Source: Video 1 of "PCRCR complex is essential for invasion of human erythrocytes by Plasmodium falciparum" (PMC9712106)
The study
The authors film malaria parasites (merozoites) meeting human erythrocytes by lattice light-sheet microscopy, and test what the parasite proteins PfPTRAMP, PfCSS and PfRh5 do in this encounter, using parasite lines in which rapamycin deletes the gene.

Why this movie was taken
It is the untreated control. The line is 3D7-PTRAMPiKO grown without rapamycin, so PfPTRAMP is still made. Purified late-stage parasites (schizonts) were added to uninfected erythrocytes and imaged at 36 °C. Parasites are stained with Mitotracker Red CMXRos (blue/cyan). The erythrocyte membrane is stained with Di-4-ANEPPDHQ (purple/magenta). The erythrocytes are loaded with the calcium indicator Fluo-4 AM (yellow, brighter when calcium rises). Single panel, a rendered view of 3D data. The printed clock runs from 0:00.000 to 3:38.680, read as min:s. The view changes: the scale bar is 5 µm in the first frame and 3 µm in the last. Some frames are repeats.

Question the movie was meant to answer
How do the parasites behave with the erythrocytes, and does the shape or calcium signal of the erythrocytes change, when and where?

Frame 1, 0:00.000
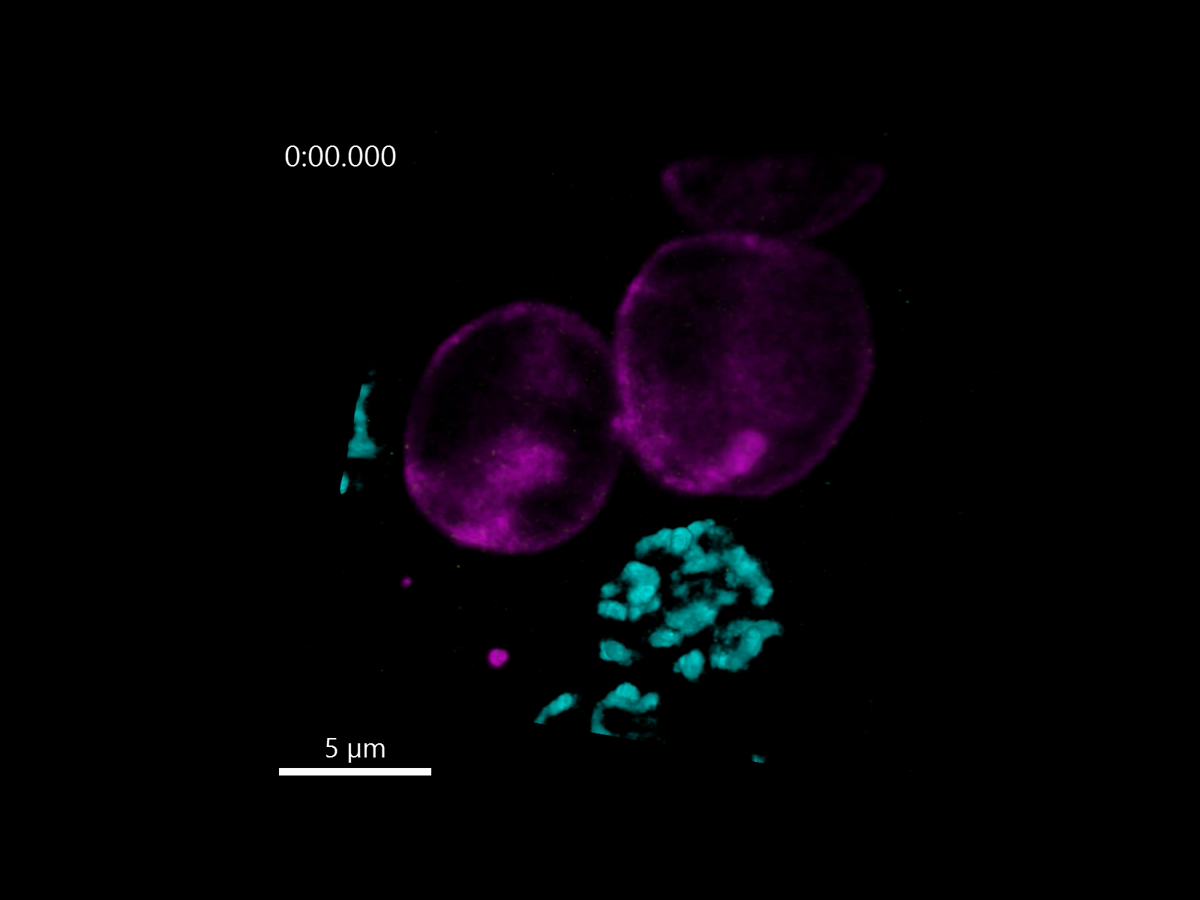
A mature schizont sits beside erythrocytes it could infect, with its merozoites still packed together. Mitotracker marks them as a compact cluster of separate bodies about 6 µm across, just short of the nearest erythrocyte. The schizont's own host membrane is not visible, probably because only the added erythrocytes carry the dye, so I cannot tell whether it has begun to rupture. More parasite material lies at the edges of the imaged volume.

From other work, released merozoites have only minutes to invade. They attach, deform the erythrocyte using surface ligands and their actomyosin motor, and reorient apically. PfRh5 then binds basigin, working with PfCSS, PfPTRAMP, PfRipr and PfCyRPA, and a calcium signal appears at the contact. A tight junction follows, the parasite drives itself in, and the erythrocyte often crenates (echinocytosis). PfPTRAMP is present here, so this control shows what the intact machinery does to host shape and calcium.

For now the erythrocytes are at rest. The two whole ones, 7–8 µm wide, have smooth, rounded outlines, and Fluo-4 is essentially dark, so their calcium is low. The brighter membrane patches inside their outlines are probably folds or dimple surfaces seen through the projection; no merozoite is visible there.

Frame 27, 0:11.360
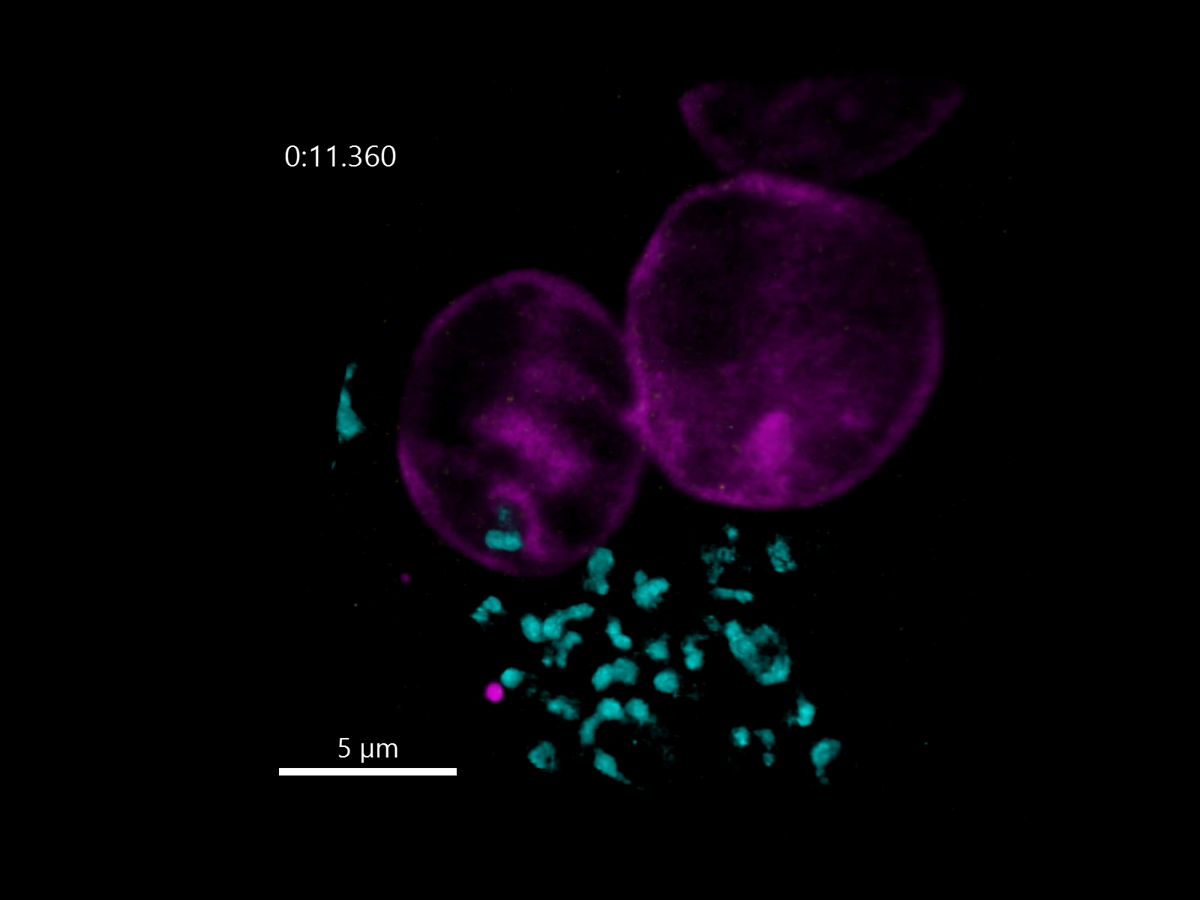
The schizont has ruptured and released its merozoites. The cluster stays compact to about 6 s, with its members already shifting, loosens by 9 s, and by 11.4 s separate merozoites are scattered over roughly 10 µm. Such an abrupt release fits the explosive egress known from other work, in which built-up pressure and outward curling of the host membrane throw merozoites apart; neither is visible here. This suggests egress had not yet happened at time zero.

One merozoite now lies within the outline of the smaller erythrocyte, beside a curved membrane fold that was absent at 9 s. The erythrocyte is probably already bending around it, which would put contact and early deformation within about 2–3 s. It is too early to call this invasion, since the projection cannot show whether the parasite is inside or pressed into the surface.

Fluo-4 stays essentially dark in both cells, so the deformation begins without a detectable calcium rise. The clock stops at 11.360 while the view enlarges, so the erythrocytes are not swelling.

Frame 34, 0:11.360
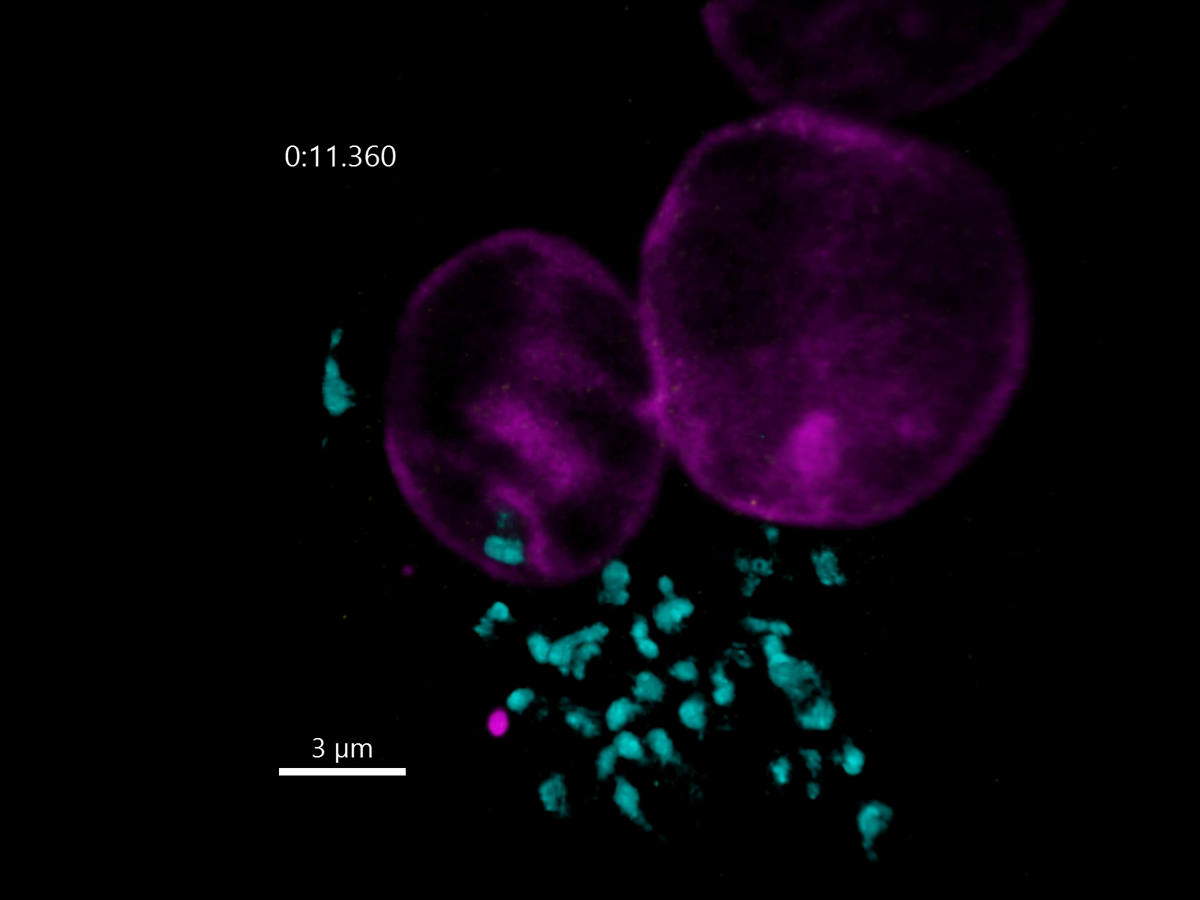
No biological time passes here: the clock stays at 11.360 s while the view enlarges and turns slightly, so none of the apparent shifts are merozoite movement or erythrocyte shape change. The changed angle does add some depth information about this one moment. Several merozoites that looked joined now separate into distinct bodies, so egress has dispersed them in three dimensions and some of the apparent clumps were parasites overlapping in projection.

The merozoite at the smaller erythrocyte stays beside the curved membrane fold as the view turns. This modestly supports real contact, with the host membrane bending around the parasite, over a chance overlap of cells at different depths. The turn is too small to tell whether the parasite is pressed into the surface or already inside, and invasion this soon after release would be unusually fast. Fluo-4 remains essentially dark at this contact, which gives a low-calcium starting point for what follows.

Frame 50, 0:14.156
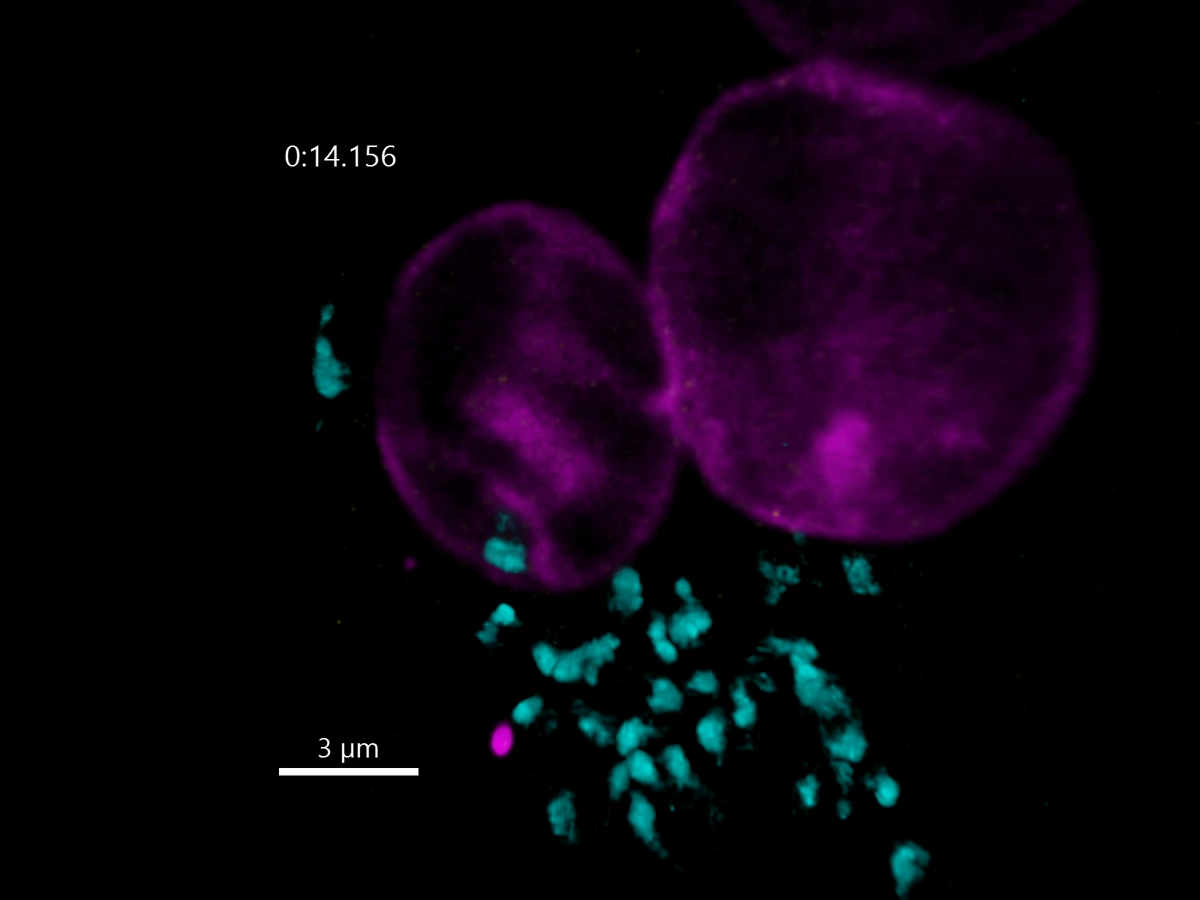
The system shows no new event over these 2.8 s of clock time. The merozoite stays beside the curved membrane fold in the smaller erythrocyte, both erythrocytes keep their outlines apart from the enlarging view, and Fluo-4 stays essentially dark.

This stillness should not be read as parasites at rest. Every free merozoite keeps the same shape and arrangement down to fine detail, whereas micron-sized bodies in fluid at 36 °C should at least jitter and tumble. The clock has probably advanced while the same imaged volume is still shown, with new volumes arriving roughly every 2.8 s, which fits the earlier steps near 6, 9 and 11.4 s.

The interval therefore cannot show whether the contact is stable, whether the parasite is pushing deeper, or whether calcium has stayed low. It also means that release, contact and first bending are timed no more finely than one such step.

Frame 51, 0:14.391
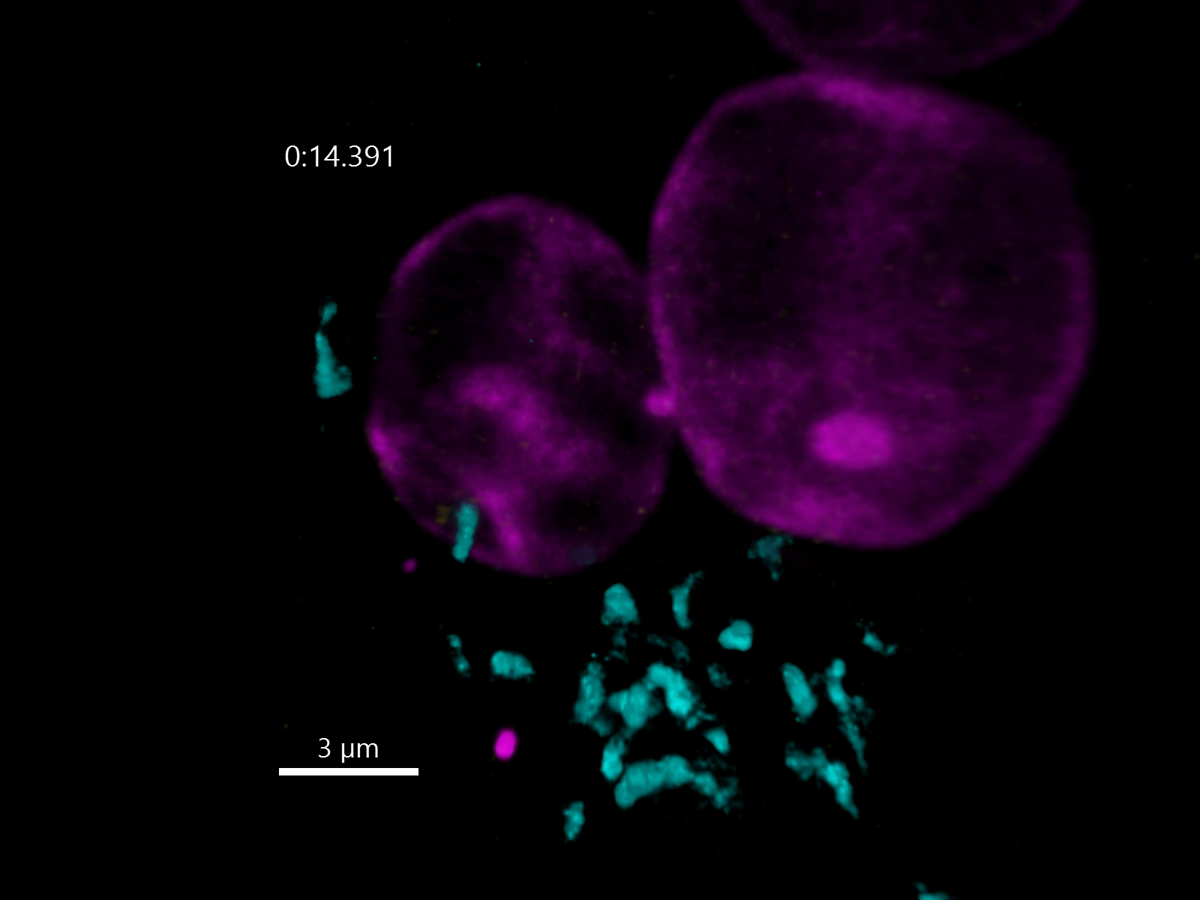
The contact at the smaller erythrocyte is holding while its geometry changes. The merozoite and the curved fold beside it have both moved about 0.5–1 µm the same way, which strengthens the case that host membrane is bending around an attached parasite. The Mitotracker body has gone from broad to a slim rod about 1.3 µm long, lying across the host rim. The merozoite may be turning, as it must to bring its apex to the membrane, but I cannot see which end is apical, and movement during the scan can distort such a small body.

The free merozoites have all rearranged, as expected of small bodies drifting and tumbling in fluid. So much change in 0.24 s of clock supports a new volume having just arrived, making the real interval nearer 3 s.

A faint Fluo-4 speck lies beside the attached merozoite, but it is barely above scattered specks elsewhere, so I would not yet call it a calcium rise. Neither erythrocyte is crenating.

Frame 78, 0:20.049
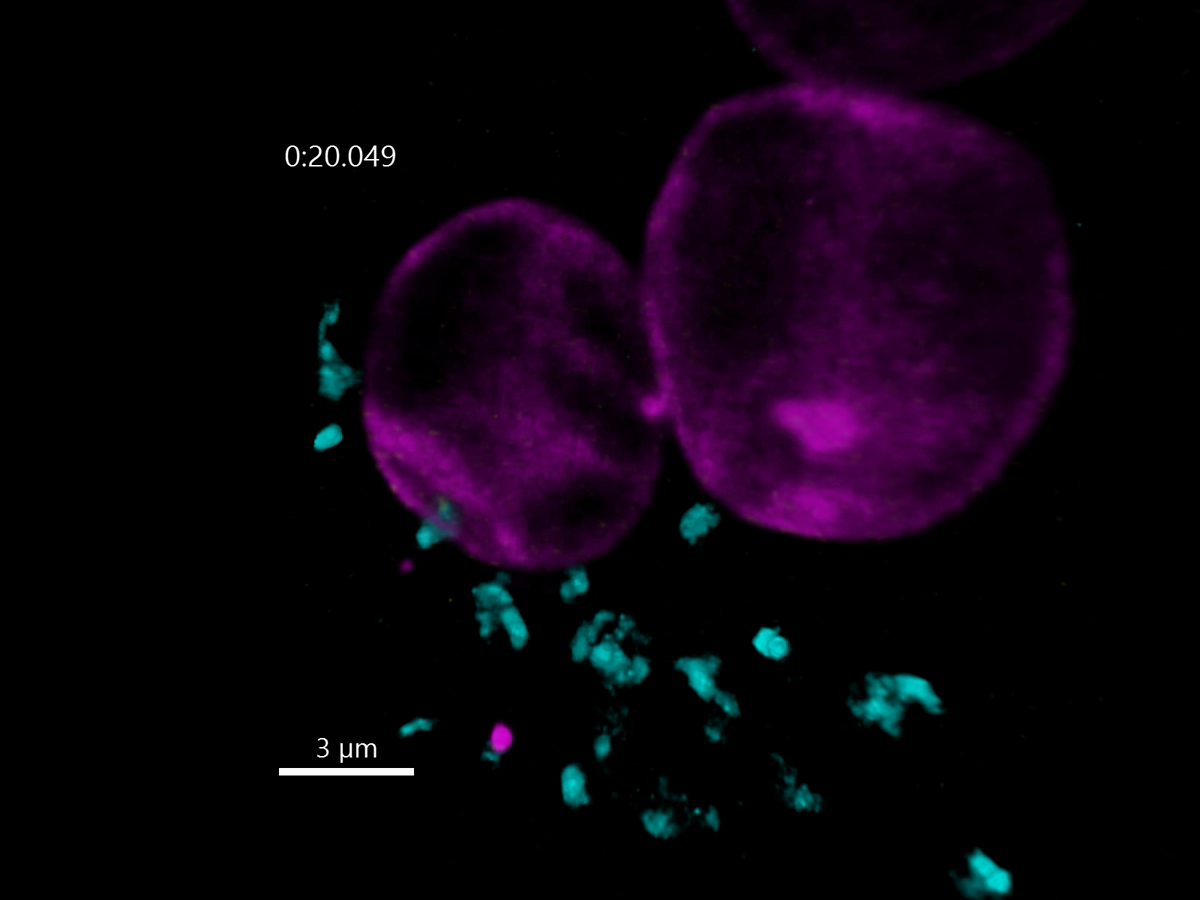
The attached merozoite now provokes a small, local calcium signal just as the host membrane springs back. In the volume arriving near 17 s, a Fluo-4 point about six times brighter than any other speck flashes at the merozoite's host-facing tip, on the smaller erythrocyte's rim, while the rest of that cell stays dark. The faint speck of 14.4 s lay at this same contact, so it was probably the start of this signal. By 20.0 s at most a tint remains over the parasite.

In the same volume the curved fold flattens into a diffuse band and the merozoite sits farther out, joined to the rim by its tip. In other work filmed this way, a punctate calcium flux coincides with such a recoil and marks the switch from deformation to internalisation (PMC8206130). Apical contact through PfRh5–basigin is the usual explanation; dye passing into the parasite's apex or calcium entering the host could give the light.

By 20.0 s the parasite still straddles the rim, its inner part dimmed where host membrane overlaps it, so entry is not established. Other merozoites keep dispersing, and neither erythrocyte crenates.

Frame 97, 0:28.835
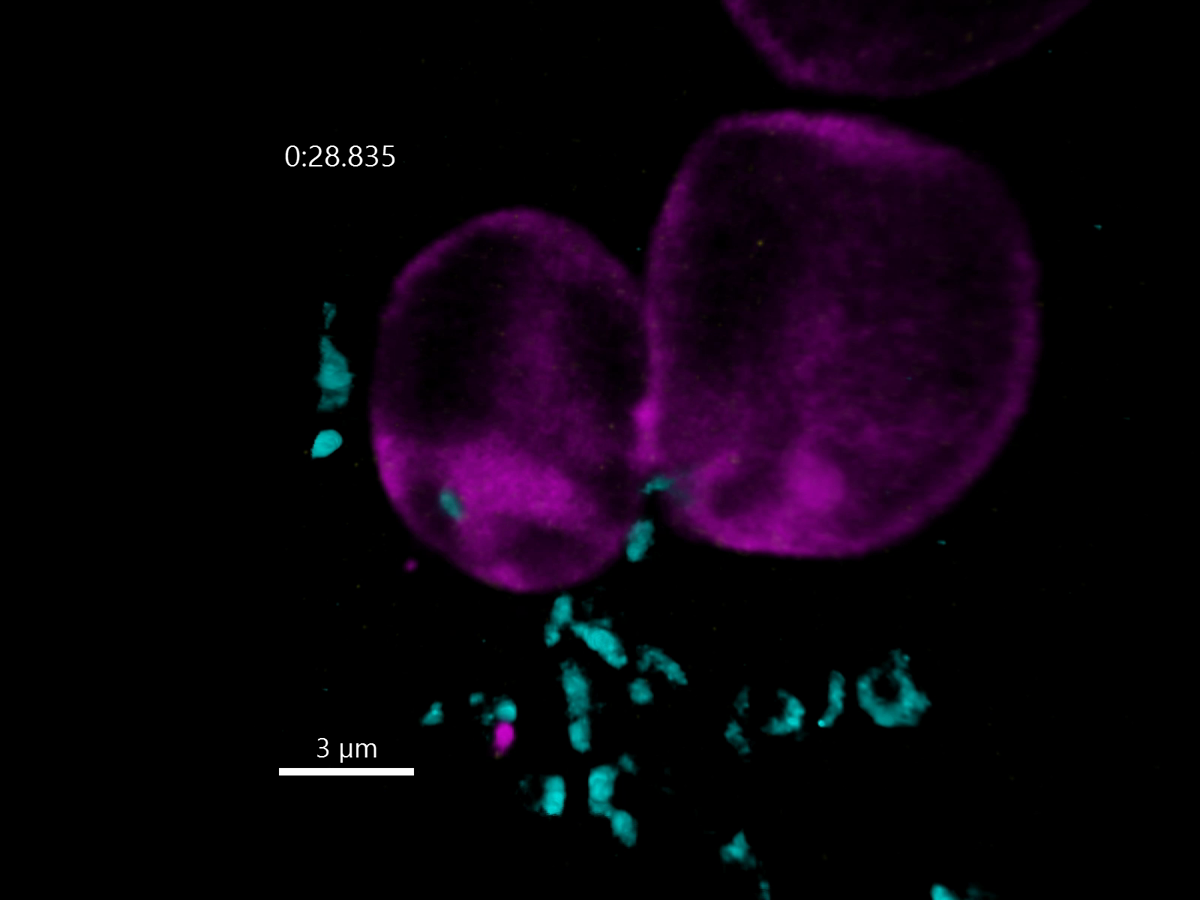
The first attached merozoite is probably entering the smaller erythrocyte, about 6–9 s after its calcium point. It shifts inward near 23 s, is a single rounded body wholly inside the outline by about 26 s, and by 28.8 s lies about 1 µm in and is dimming behind host membrane. The membrane beside it gathers into a strong band, breaks into several folds, then forms a broad patch, as expected if membrane is being drawn in around the parasite. Internalisation takes about 10 s in other work (PMC4344246), which fits this pace. Entry is still unproven, since a parasite sliding over the surface would project the same way.

Other merozoites have reached the cleft between the two erythrocytes by 26 s. By 28.8 s a faint Mitotracker body there reaches the larger cell, which has developed a curved fold next to it and changed its outline, having looked briefly angular at 23 s. A second parasite is probably engaging this host.

Fluo-4 shows no renewed punctum or cell-wide rise, so this movement and bending proceed without detectable sustained calcium entry. Neither cell is crenating.

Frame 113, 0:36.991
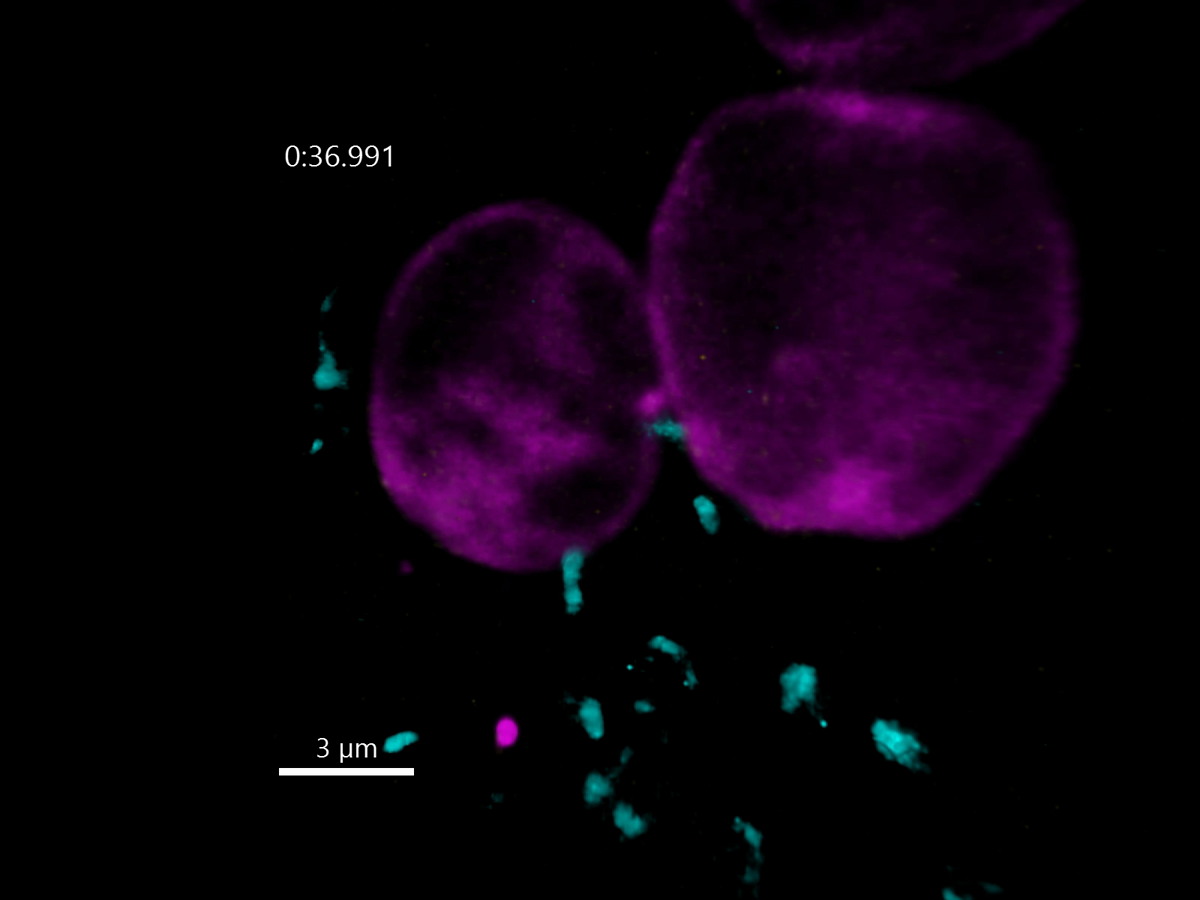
Several merozoites are now working the erythrocyte surfaces around the cleft, and one may be triggering calcium at the larger cell. In the volume arriving near 31.6 s, Fluo-4 tints the side of a cleft merozoite that faces the larger erythrocyte, the strongest such spot in that volume but about four times weaker than the 17 s point. A fainter speck sits at the same contact near 34.5 s and is gone by 37 s. This may be a weak or poorly sampled apical signal; it is too close to background to be sure.

In the larger cell, the curved fold condenses by 31.6 s into a round membrane disc about 1.3 µm across, then spreads and fades, leaving that edge flattened and angular. No Mitotracker body sits in the disc, so it is probably a transient dimple or fold. On the smaller cell, the lower rim is briefly indented beside newly arrived parasites; by 37.0 s one rod-like body, possibly two joined end to end, stands end-on to a rounded rim. That suits apical contact, though the apex is unmarked.

The first attached merozoite fades sharply near 31.6 s, leaving only a trace within the folded membrane. Host membrane now probably masks it, consistent with entry. Neither cell shows a cell-wide Fluo-4 rise.

